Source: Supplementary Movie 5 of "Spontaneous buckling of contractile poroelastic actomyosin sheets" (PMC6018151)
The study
The authors build thin sheets of purified proteins in a sealed, non-stick chamber, with no cells. Actin (rabbit skeletal muscle) polymerises in the presence of skeletal muscle myosin II motor clusters, the cross-linker fascin and ATP. The drop does not touch the side walls. They study how the motors change such a sheet, which starts out homogenous, over time.

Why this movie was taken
It follows one sheet in three dimensions by spinning disk confocal microscopy. Actin is labelled with Alexa-Fluor 488 (green); the myosin is not shown. The large panel is a top view (xy plane) at one specific height, so material above or below that plane may look dim or absent. The narrow strip at the top is a side view (xz plane) and the strip at the left is the other side view (yz plane). Chamber height 160 µm, drop volume 4.9 µL, initial sheet radius 3.1 mm, so only part of the sheet can be in view. Scale bar 200 µm. No clock is printed and the frame interval is not stated.

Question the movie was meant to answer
How do the distribution of actin and the shape of the sheet, seen from above and from two sides, change over time?

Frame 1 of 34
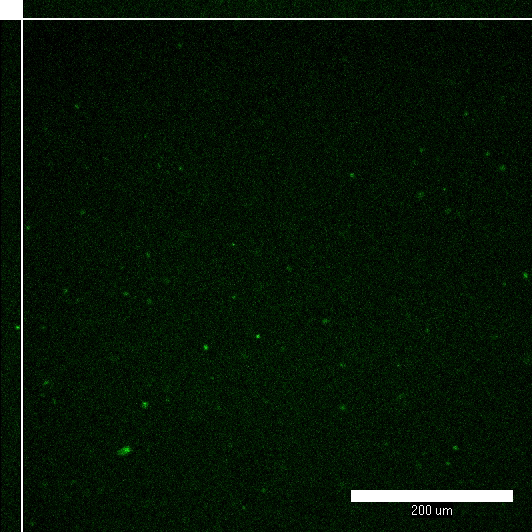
This is a minimal contractile material built from purified proteins. Actin monomers polymerise into filaments, fascin packs filaments of like polarity into stiff bundles and links them into a network, and clusters of skeletal muscle myosin II burn ATP to walk toward filament barbed ends. In other reconstituted actomyosin gels, a motor cluster pulling on several filaments at once generates tension, which becomes large-scale contraction only if cross-links connect the network well enough to carry it. Because the drop does not touch the side walls and the surfaces are non-stick, the sheet is free to pull in its edges, thin or bend. The experiment asks how these internal forces redistribute actin and reshape the sheet in plane and across its thickness.

At present the actin is nearly uniform and shows no resolved network: a faint, even haze fills this roughly 0.6 mm window, a small part of a sheet about 6 mm across, and both side views are similarly dim, with no distinct layer. The haze probably combines monomers and short or thin filaments with camera noise. Scattered bright specks and one larger clump, some 15–20 µm long, are local actin accumulations, perhaps early aggregates gathered by motors, though unlabelled myosin leaves that untested. No edge, bundles or contraction are evident yet.

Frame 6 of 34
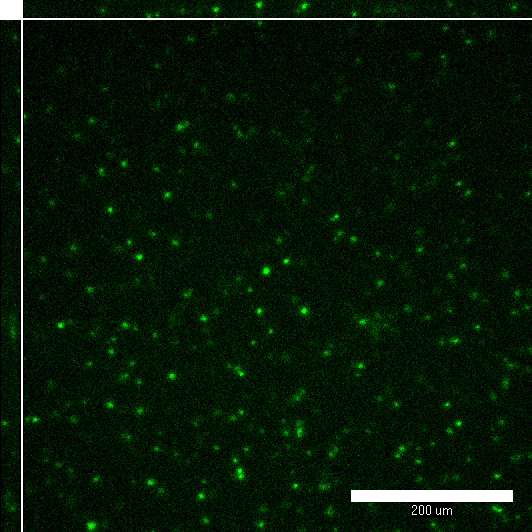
Actin is gathering into many discrete foci while the layer that holds them shrinks across its thickness. Tens of faint specks have given way to well over a hundred brighter ones, grainy on a scale of about 10 µm, with most of the gain before frame 5. A companion side-view movie of this same sheet, whose clock puts these frames about 27 s apart, shows foci near the two faces converging: their vertical spacing falls by about 30% in 44 s around frames 2–4, and keeps falling. In-plane spacing stays constant to within about 1% while neighbouring foci drift together, so contraction acts first across the thickness.

Myosin stress probably compacts the sheet this way first because solvent leaves a thin layer more easily through its faces than through a distant rim. Growing filaments and fascin bundling also concentrate the label. Myosin gathers actin/fascin bundles into clusters in similar gels (PMC3388086), and in a companion gel with labelled motors the actin foci form at motor clusters already present. Motors therefore probably sit at these foci too, though they are unseen here and no radial arms are resolved.

The scan depth steps between frames 4 and 5, so some newcomers are simply different material in the imaged plane.

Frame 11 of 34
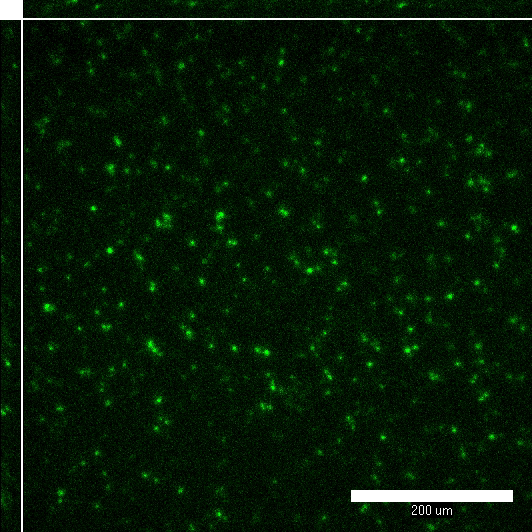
The sheet switches from contracting across its thickness to contracting in plane. Up to frame 9, neighbouring foci creep together by a few micrometres per frame with their in-plane spacing unchanged, while both side views show them crowding into a narrower band of depth. In the companion side-view movie of this sheet their vertical spacing falls by roughly a further third, and this probably draws foci out of the imaged plane, where they become somewhat fewer. The scan depth is then reset between frames 9 and 10, so foci cannot be matched across that step, and much of the later gain is different material in the plane.

In the final step, recognisable constellations move nearly 100 µm together, while spacing shrinks by about 6% along one in-plane axis and only about 1% along the other. The companion movie shows that same axis shortening steadily, by 1–2% every 5.5 s with the scan at a fixed depth, so repositioning does not explain it.

Myosin pulling on fascin-linked bundles probably now transmits tension far enough to drag the patch toward a distant part of the sheet. Unequal shortening suggests that contraction is arriving from one side, although a flow gradient could contribute. The side views show no bend yet.

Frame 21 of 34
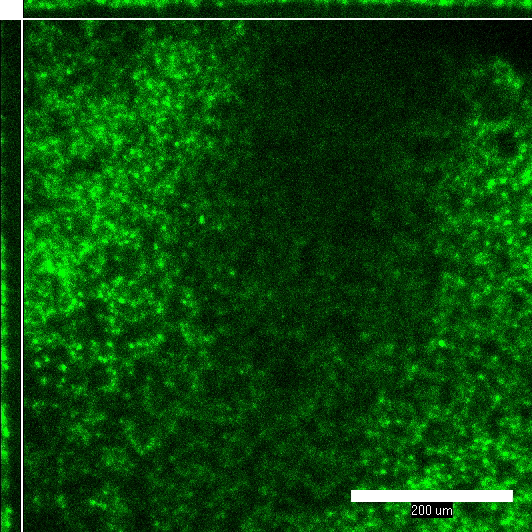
The sheet contracts in plane at its fastest, which condenses the actin, and it begins to bend. Actin foci become more numerous and line up in chains, evidence for strands that could carry tension. The companion side-view movie shows spacing along one in-plane axis shrinking by up to 3% every 5.5 s around frames 13–15, while the layer's brightness roughly doubles at a fixed scan depth, so compaction itself concentrates actin. Oblique streaks in one side view are foci moving fast during the vertical scan. From frame 18 the same foci can be followed: the patch moves as one piece by about 125, 110 and then 95 µm per frame and shortens by about 20% along both in-plane axes, so this is connected contraction, probably driven by myosin, and already slowing.

Actin nearly vanishes at frame 16 because the scan left the sheet, so the brightening up to frame 18 is not all condensation. The side views show a bright layer cut off at one scan limit, so its full thickness is not seen.

Late in the interval, a dim zone spreads into a broad band between two dense flanks, and the layer in one side view begins to leave the scanned depth there. Its gradual borders and residual haze fit material curving away, as in buckling, though local depletion is not excluded. The nearly black corner could be a sheet edge.

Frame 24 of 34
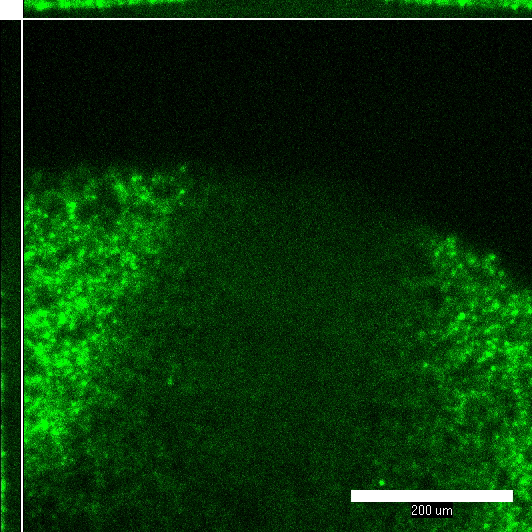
The sheet is now contracting as a connected material and buckling. Its free boundary sweeps inward across the window, so the dark corner I was unsure about was its exterior. Recognisable foci and pores travel with it, about 80, 65 and then 50 µm in successive frames, so inward motion is slowing. The edge outruns the material behind it: the actin mesh next to the rim shortens by about a tenth toward the interior and by about 14% along the rim, which rigid drift or repositioning would not cause. Myosin pulling on fascin-linked bundles probably drives this compaction, squeezing solvent from the network; the slowing may reflect growing resistance from the denser actin.

The dim band keeps an even haze that ends along the same continuous edge, and one side view now shows the actin layer sloping out of the scanned depth between the two flanks. This favours an out-of-plane arch over tearing. The band's sudden widening by frame 23 owes something to small steps in scan depth, so I would not read all of it as growth of the arch. Contraction that varies across the radius or thickness could cause the bend, but within this window the shortening along the rim is nearly the same at every distance from the edge.

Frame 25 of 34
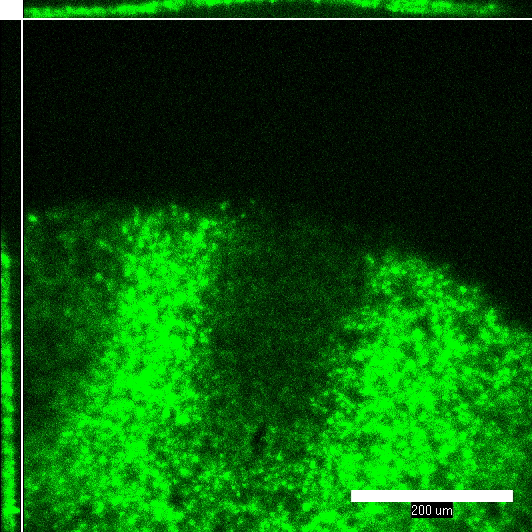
The sheet is buckling as a continuous layer: the side view across both flanks now shows one unbroken arch whose crest just reaches the limit of the scan, where the middle was previously missing. This strengthens buckling over tearing. Actin lies in two dense bands where the arch's flanks cross the imaged plane. The dim valley between them is widest at the free edge and closes toward the interior, so the rim bends most, as in a ruffle, and the other side view agrees: its layer is displaced more at the rim. The rim may have become too long for the interior it is attached to, but that is a guess from the shape.

Material near the edge advances about 45 µm, down from nearly 60 in the step before, so contraction is still slowing. The whole layer also shifts abruptly in depth in both side views, and the companion side-view movie places this within seconds, so a scan-range reset explains most of the bands' inward displacement and brightening; I would not read that as new compaction. A small dark slit near the valley's inner end could be a local gap.

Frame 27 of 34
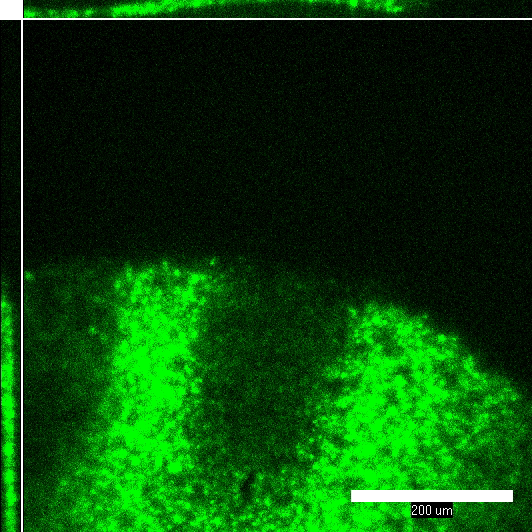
The sheet is still contracting as a connected material, but more slowly, and it carries its buckle inward with it. The rim advances nearly 40 and then just over 30 µm in successive frames, after about 45 before. The same foci and pores bound the dim valley, so the fold stays attached to one piece of network and is not a wave passing through it.

The small slit travels with its neighbours and does not widen, so it is probably a real gap or thin spot that tension is not tearing open. It moves only about 30 µm per frame, and its distance to the rim shortens by about 4%. Spacing along the rim shrinks by the same amount, so compaction is close to equal along both in-plane axes.

Both flanks lose signal on their outer sides, and the arch's crest is again cut off at the scan limit. The flanks may be steepening, but a depth shift or the fixed side-view slice meeting material nearer the rim could contribute. The slowing fits a denser network resisting myosin, though declining motor activity is also possible.

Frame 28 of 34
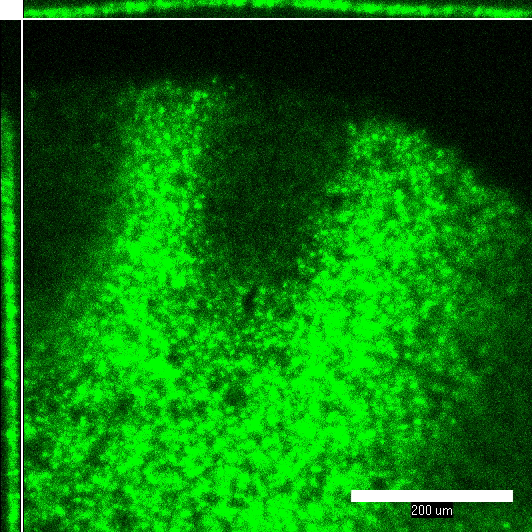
The sheet has not recoiled. The rim, the small slit and flank landmarks all appear about 225 µm outward, opposite to the steady inward pull, yet the network between them is slightly shorter. Elastic recoil or swelling would stretch the network, so the field was almost certainly recentred, and rim speed cannot be read from this step. Contraction continued underneath: spacing shortens by about 1.6% from rim to interior and 1.8% along the rim, in line with the slowing trend and nearly equal on both axes.

The newly exposed interior shows how the buckle is anchored. The dim valley ends roughly 250 µm from the rim, where its flanks merge into a continuous, porous actin mesh. The side view now cuts deeper material and shows a shallower, unbroken arch. That supports a ruffle strongest at the rim, possibly because the rim has excess length relative to the interior. It also makes slice position a likelier explanation than flank steepening for the previously cut-off crest. The slit remains unwidened.

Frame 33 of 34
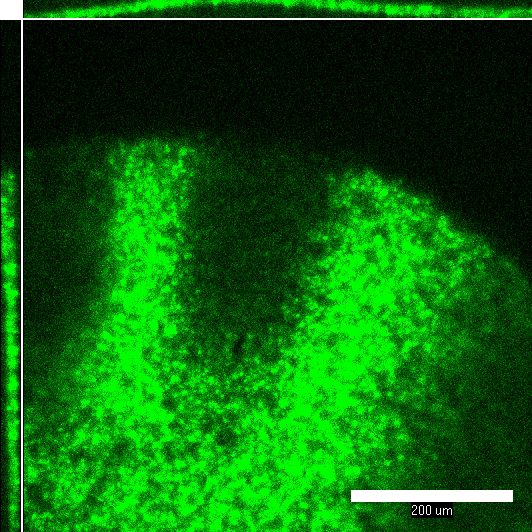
The sheet is still contracting, ever more slowly, and its buckle probably deepens. The rim moves inward about 70 µm over five frames, its steps falling from nearly 20 to about 10 µm, while the slit moves about 57 µm. Spacing shortens by about 4–5% both from rim to interior and along the rim, so real compaction persists within the drift. Actin network increasingly resisting compression, or myosin losing activity as ATP runs down, could explain the slowing; neither is measured.

Measured against the moving network, the dim valley widens: both flank bands lose some 5–13 µm on their valley side, and the dimness now reaches the slit. Near the rim the bands slide away from the valley more than they narrow, as a rising arch or a small depth shift would cause. Farther in they lose signal on both sides, which fits steeper flanks. In the side view the crest rises while one flank sinks, which a simple depth shift cannot do, although the fixed slice now cuts material nearer the rim.

A dark break briefly appears in the side view as the slit passes under the slice, suggesting a gap through the layer. The slit does not widen, so the surrounding mesh still holds.

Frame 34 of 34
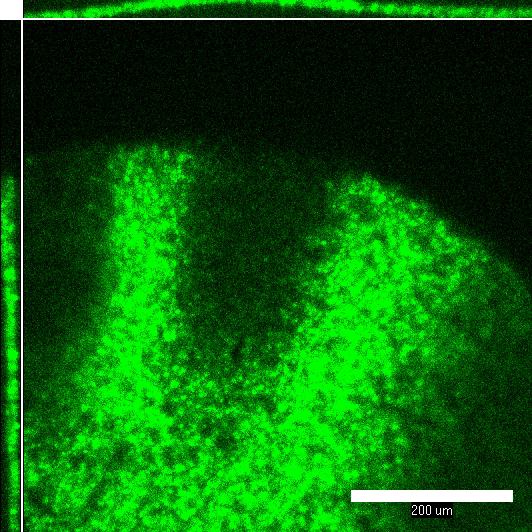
The sheet is nearing mechanical arrest but has not stopped. The rim and its foci creep inward by about 7 µm, and the slit and deeper pores by about 4–6 µm, so the network still shortens by about 0.6% along both in-plane axes, roughly a fifteenth of its rate at frames 18–19. The same network still borders the dim valley, the slit stays narrow, and the side view shows a continuous arch, so the buckle persists without visible tearing or relaxation.

Myosin contraction has probably come close to balance with the stiffness of the dense, fascin-linked mesh, although fading motor activity as ATP runs down could look the same. Persistence alone does not show that the shape is fixed, since motors may still be holding it under stress.

Across the movie, nearly uniform actin gathered into foci while the layer thinned, then contracted in plane and folded most strongly at its free edge. This supports active contraction driving buckling, although the uneven strain that would produce the fold remains inferred: in this window the shortening along the rim was nearly the same at every distance from the edge.

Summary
Purified actin polymerises, fascin bundles and links the filaments, and ATP-driven myosin clusters pull on them. No clock is printed here, but a companion side-view movie of the same sheet carries one, and matching its scan resets puts frames about 27 s apart, so the movie lasts about 15 minutes. In frame 1 actin was a nearly even haze with few specks. By frame 6 it had gathered into many foci, and up to frame 9 the layer holding them collapsed across its thickness, with in-plane spacing unchanged. In-plane contraction showed by frames 10–11 and was fastest around frames 13–15; from frame 18 to 21 the patch shortened by about 20% along both in-plane axes. A dim band appeared by frame 20–21, the free edge swept into view by frame 24, and by frame 25 a side view showed an arch. Contraction then slowed from about 9% per frame (frames 18–19) to 0.6% (frames 33–34) while the fold persisted. The near-black frame 16 and the outward jump at frame 28 were almost certainly changes of scan position. Myosin probably drove all this, but it was not imaged, and no motor-free control is shown.

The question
Actin changes from a nearly uniform haze (frame 1) to scattered foci (frames 6–11), then to a dense, porous mesh in a compact layer (frames 18–21). The sheet first thins (frames 2–9), then shrinks in plane (frames 10–34) and bends out of plane: from above, two dense bands flank a dim valley that is widest at the rim and closes toward the interior, while the side view across them shows a continuous arch (frames 25, 28 and 34). The movie answers clearly for this patch that the sheet condenses, contracts and buckles. It answers only partly for the whole sheet, because one small region is visible, the scan was repositioned several times, and it sometimes cuts off the crest or one face of the layer. Cause remains open.

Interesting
First, contraction is ordered: thickness first, plane later. Vertical spacing of foci fell steadily for nearly three minutes before in-plane spacing changed. Solvent may escape more easily through the faces of a thin sheet than through its rim. I am confident of the order, less so of the cause. Varying thickness and tracking solvent with small beads would test it.

Second, the fold stays with the same foci and pores from frame 25 onward and is strongest at the rim. Excess rim length is a natural explanation, but in this window the shortening along the rim is nearly equal at every distance from the edge. In frames 18–21, however, shortening toward the interior is slower near the outer side of the view than deeper in, as if the outer part had compacted earlier. In companion low-magnification movies, contraction starts at the boundary, and a buckling sheet forms a dense rim first. Confidence in the cause is moderate. Mapping strain against radius across the whole sheet would test it.

Third, foci appear before in-plane contraction and later join into the mesh. In a companion gel with labelled motors, actin foci coincide with myosin clusters, so they are probably nodes where motors gather bundles. Omitting myosin and titrating fascin would test this.

Fourth, contraction nearly stops without visible recoil, and a small slit never widens. The dense mesh may balance motor stress, or ATP may be running out. I am fairly sure of the slowing, not its cause. Adding ATP late, inactivating myosin with light-controlled blebbistatin, or laser-cutting the sheet and measuring recoil would separate these.

